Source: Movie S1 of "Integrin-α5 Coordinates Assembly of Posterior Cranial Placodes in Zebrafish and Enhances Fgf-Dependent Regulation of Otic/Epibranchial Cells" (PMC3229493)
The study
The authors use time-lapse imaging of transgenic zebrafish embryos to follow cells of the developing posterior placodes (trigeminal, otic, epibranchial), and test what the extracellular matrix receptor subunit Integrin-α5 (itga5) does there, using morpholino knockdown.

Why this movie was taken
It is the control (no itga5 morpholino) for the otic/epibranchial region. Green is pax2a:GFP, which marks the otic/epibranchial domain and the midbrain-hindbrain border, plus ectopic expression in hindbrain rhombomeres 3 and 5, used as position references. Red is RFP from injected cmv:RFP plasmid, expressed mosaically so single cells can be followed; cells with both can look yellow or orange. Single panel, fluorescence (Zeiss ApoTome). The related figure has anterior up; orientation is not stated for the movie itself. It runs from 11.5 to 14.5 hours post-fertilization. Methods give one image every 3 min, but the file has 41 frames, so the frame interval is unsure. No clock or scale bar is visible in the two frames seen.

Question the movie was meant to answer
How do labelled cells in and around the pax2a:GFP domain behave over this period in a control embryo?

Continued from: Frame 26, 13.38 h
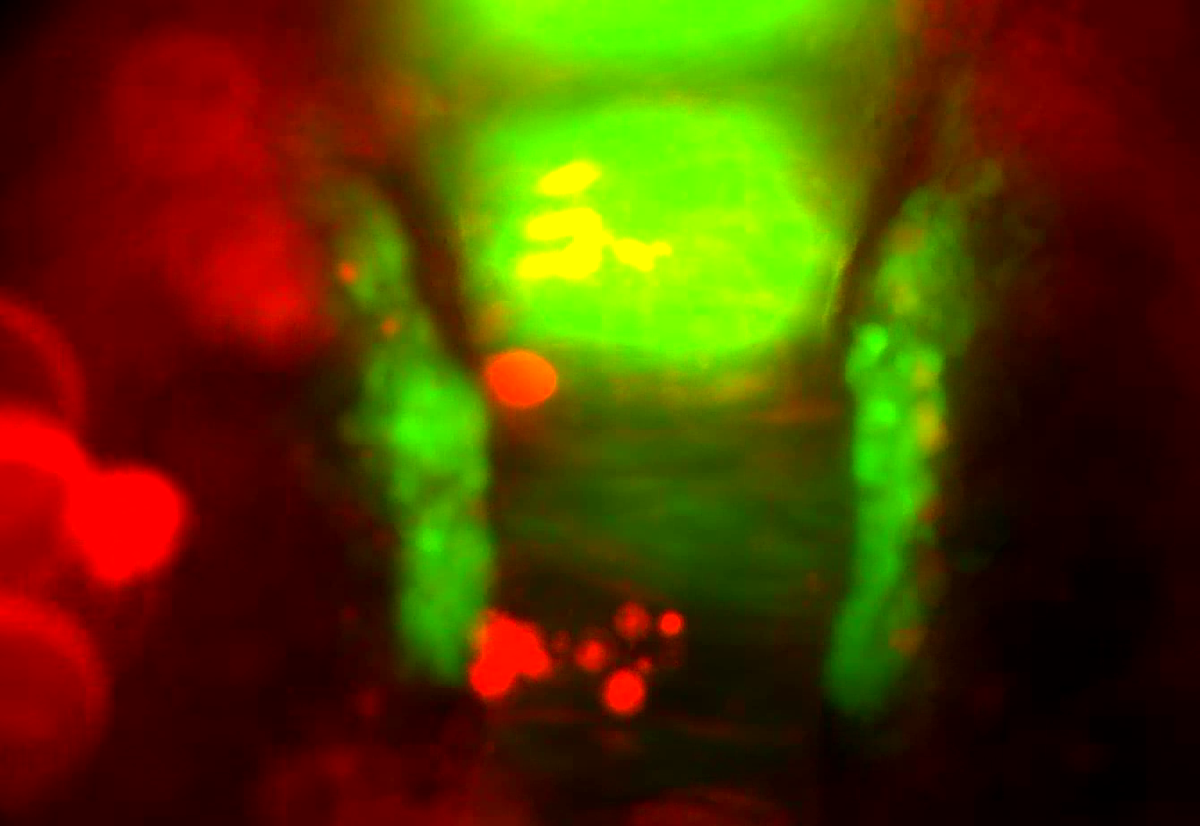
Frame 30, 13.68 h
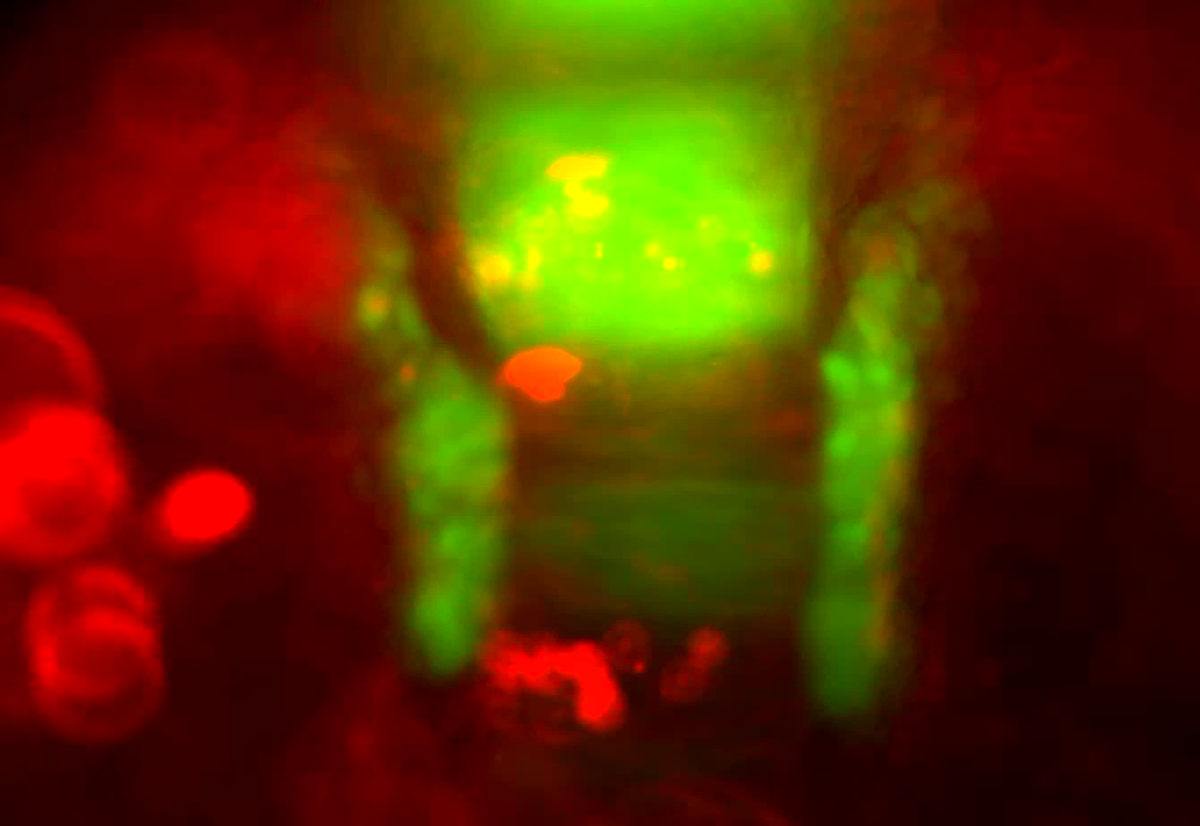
Convergence continues in both otic/epibranchial domains, and the hindbrain between them narrows by about one-tenth. More than half of this comes in the last step, when focus changes and several unrelated landmarks jump by several intervals' worth of their usual movement. Images were probably skipped there, so I wouldn't call it a sudden acceleration; the domains' opposite shifts do rule out simple sideways drift. The RFP cell behind rhombomere 3 moves medially about as far as its neighbouring strip, so its earlier lag was not lasting independence, and shared convergence regains some support.

Movement also has a lengthwise part: two RFP cells in the slender anterior part of one strip move backward as well as medially, as if being drawn toward its thicker part.

Rhombomere 5 is now definable: a weak pax2a:GFP band has an anterior border separated from rhombomere 3 by a GFP-poor gap, presumably rhombomere 4. The strips therefore lie mainly beside rhombomeres 4 and 5.

The lobed posterior cell becomes a granular, irregular mass, making a second death more likely, while the older fragments regroup, perhaps during clearance. In rhombomere 3, double-labelled bodies scatter as small spots across the midline; fragmentation, crossing cells or other cells entering focus could explain this.

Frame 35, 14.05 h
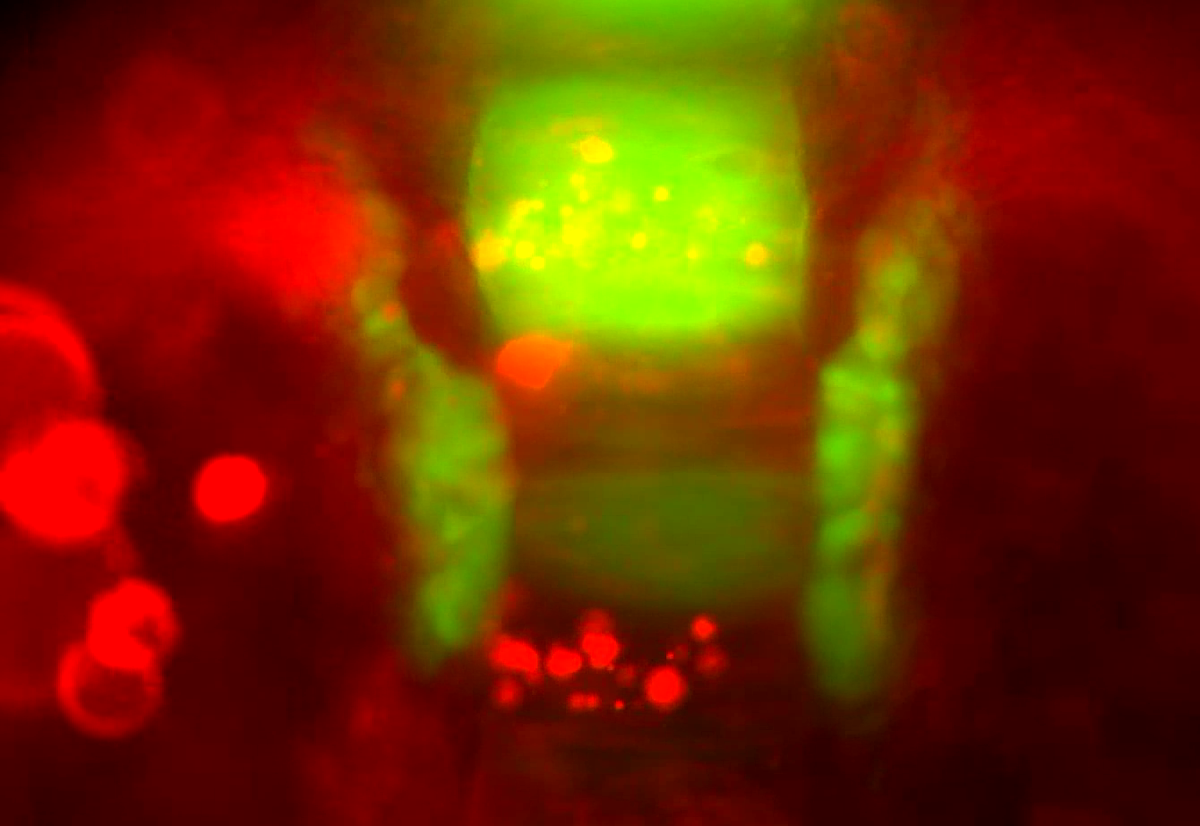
Medial convergence of the otic/epibranchial domains has nearly stalled: both medial edges hold about the same distance apart. Movement along the strips continues, however. The RFP cells in the slender anterior part of one strip, and the foremost margin cell beside the other, creep backward relative to the hindbrain. The GFP-negative RFP cells far lateral to one strip still move medially, most clearly the isolated one, which also changes from oval to rounder. They therefore close on a nearly stationary strip, so tissue carried along evenly cannot explain all of their motion. Active migration is possible, but these cells may lie at another depth, and their fate is unknown.

The granular posterior mass breaks into many smooth spheres by about 13.75 h and these then barely move, which strongly supports a second apoptosis and argues against engulfment or division. In rhombomere 3, the double-labelled cells also become more numerous small round bodies and the elongated one shrinks. Fragmentation is now likelier there than midline crossing. Such repeated loss of RFP cells raises the chance of expression toxicity or light damage.

Rhombomere 5 now shows a posterior border too, bowed backward at the midline.

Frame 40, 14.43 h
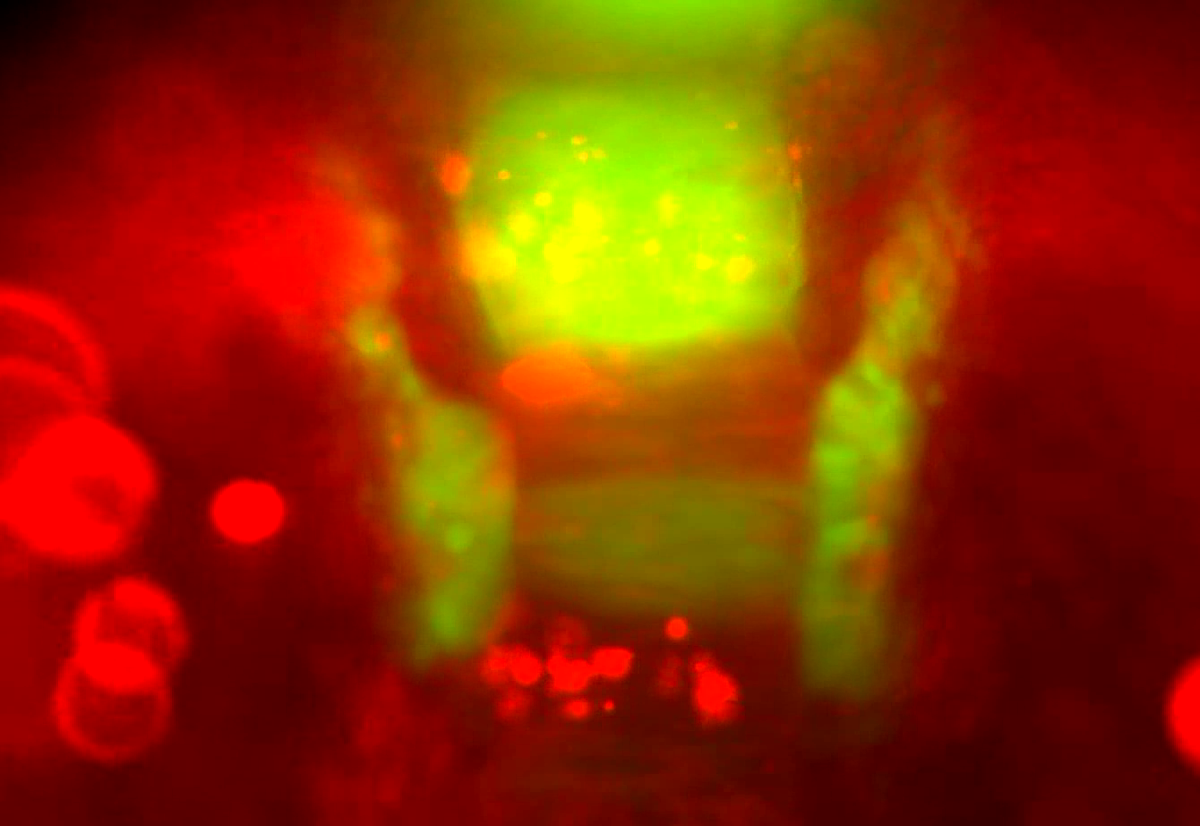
The otic/epibranchial domains have largely finished narrowing, with both medial edges nearly fixed, and lengthwise movement now dominates. In one strip, two RFP cells at its slender anterior part move backward, well beyond the small backward shift of the hindbrain bands, while its posterior end hardly moves. Its thick part shortens, as expected if cells gather toward a future otic placode. In the opposite strip, the foremost RFP margin cell also moves backward beyond the hindbrain shift, but by less. Its presence on both sides makes real tissue shortening likelier, though tilt or late refocusing may contribute.

The isolated far-lateral RFP cell keeps moving medially and backward, closing on the stationary strip. Another RFP cell comes into view far lateral on the opposite side. This may reflect inward movement on both sides, but its path is too short to establish migration, and neither cell's fate is known.

The apoptotic bodies behind rhombomere 5 become lumpier but persist, perhaps gathered by neighbouring phagocytic cells. Spots newly visible at rhombomere 3's edges appear with blurring, so they aren't evidence of fresh death. The RFP cell behind it ends stretched toward the midline, which may also be partly blur.

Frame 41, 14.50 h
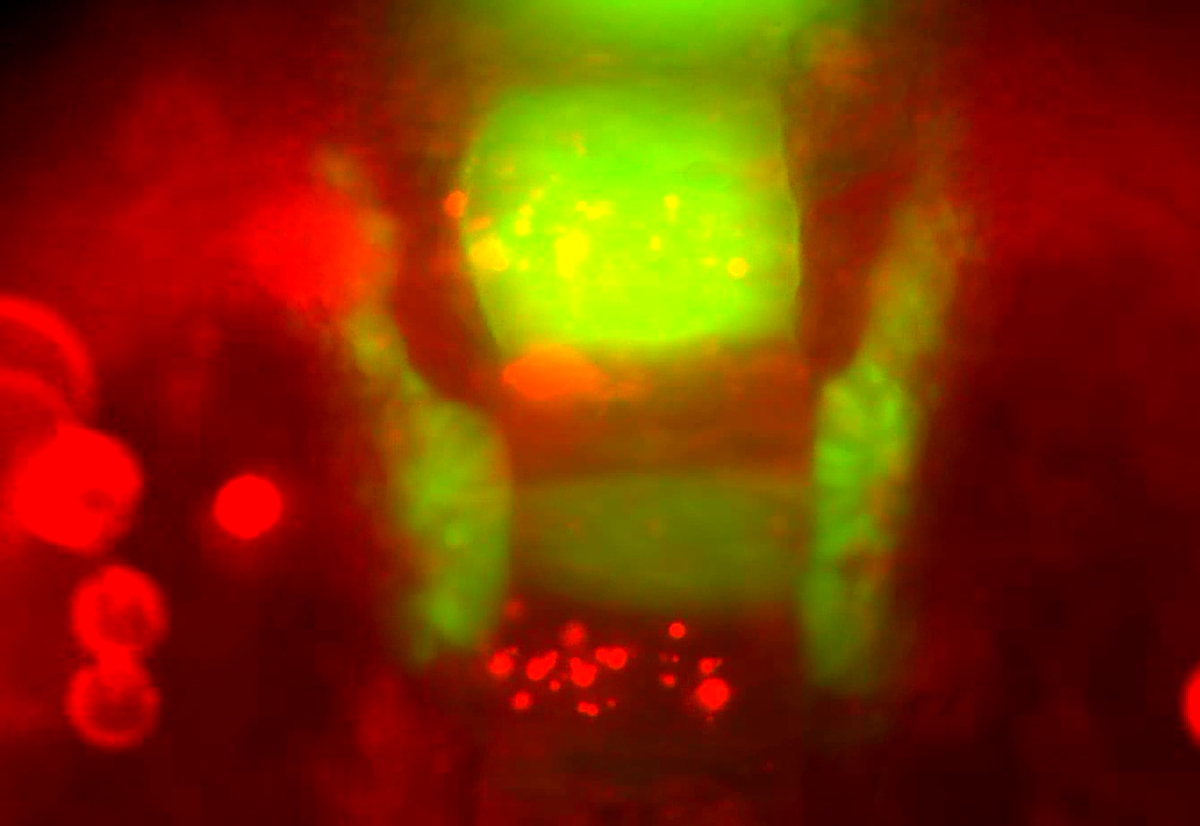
The otic/epibranchial domains hold their shape at the end of the movie, as compact strips beside rhombomeres 4 and 5. Neither medial edge advances, and the two RFP cells in the slender anterior part of one strip stop moving backward without returning, so the lengthwise shift pauses. Within both thick parts, GFP-positive cells appear as narrow, closely packed bodies, several turned across the strip; this may be early epithelial packing before placode thickening, though sharper focus helps.

The isolated far-lateral RFP cell also stops. The other far-lateral cells' ring-like outlines shrink as focus shifts, so these cells lie at another depth and their apparent size changes aren't biological.

The apoptotic bodies behind rhombomere 5 are again separate small spheres, so their lumpiness was blur and my suggestion of phagocytic gathering loses its support. The RFP cell behind rhombomere 3 still tapers medially in sharper focus, making real mediolateral elongation likelier.

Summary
The otic/epibranchial placodes arise from shared Pax2a-positive ectoderm beside the hindbrain. Other work shows that Fgf induces this domain; cells then gather while the neural plate narrows. At 11.5 h, pax2a:GFP cells form two patchy, loose lateral fields. By 12.3 h they have packed into continuous strips, and the strips keep moving medially until about 13.7 h, by which time the distance between their inner edges has fallen by roughly two-fifths to one-half. Lateral RFP cells often outpace those edges, mostly in order, so each strip narrows as well as moves. Two neighbouring lateral cells come to lie side by side, and the row of marked lateral cells shortens along the body axis by about a fifth by 13.1 h. Shared convergence probably carries both tissues, but hindbrain cells do not consistently match the strips, so active placodal movement may contribute. After 13.7 h the inner edges nearly stop, while cells at the anterior ends keep moving backward, more in one strip than the other. By 14.5 h narrow, closely packed cells suggest early epithelial organisation. Meanwhile rhombomere 5 becomes definable behind rhombomere 3, and several RFP cells in the hindbrain region fragment. GFP gains are partly acquisition changes.

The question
The movie answers this partly. It clearly shows bilateral convergence and compaction (11.50 to 13.68 h), then near-arrest of medial movement with continued lengthwise gathering (13.68–14.50 h). Between 11.50 and 13.15 h, RFP cells lateral to one domain move medially, end against its margin and mostly keep their neighbours, which favours ordered, directional movement over extensive mixing. The movie cannot separate crawling from passive carriage, or cell recruitment from new pax2a expression. In Xenopus, otic progenitors move at about the same average speed as neighbouring cells but with more persistence (PMC5155537), so track persistence would be more telling than speed here. Few RFP cells lie in the domain, depth is unresolved, and focus and exposure vary. Many landmarks jump together between 13.60 and 13.68 h, so images were probably skipped; absolute speeds and the exact time of arrest are unreliable. As a control alone, it gives a baseline but cannot show what Itga5 does.

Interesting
1. Two posterior RFP cells break into persistent spheres by 12.85 and 13.75 h, and rhombomere 3 cells probably do likewise. Apoptosis is likely for the posterior pair; its cause is unknown. Compare annexin V or active caspase-3 at different RFP doses, with and without illumination, and label phagocytes to follow clearance.

2. An isolated far-lateral RFP cell advances after the nearby strip stalls, stopping by 14.5 h. It could be a late-arriving placode precursor, but also another cell type at a different depth; confidence is low. Confocal tracking with membrane and nuclear labels, followed by photoconversion, would show its route and fate.

3. A GFP-poor wedge separates rhombomere 3 from each strip's slender anterior part by 14.5 h, whereas the thick parts lie close to rhombomere 5. Neural crest or other tissue may occupy the wedge. I am fairly sure of the gap, but not of its contents. A sox10 or foxd3 reporter with fibronectin staining would test for crest and a matrix boundary.

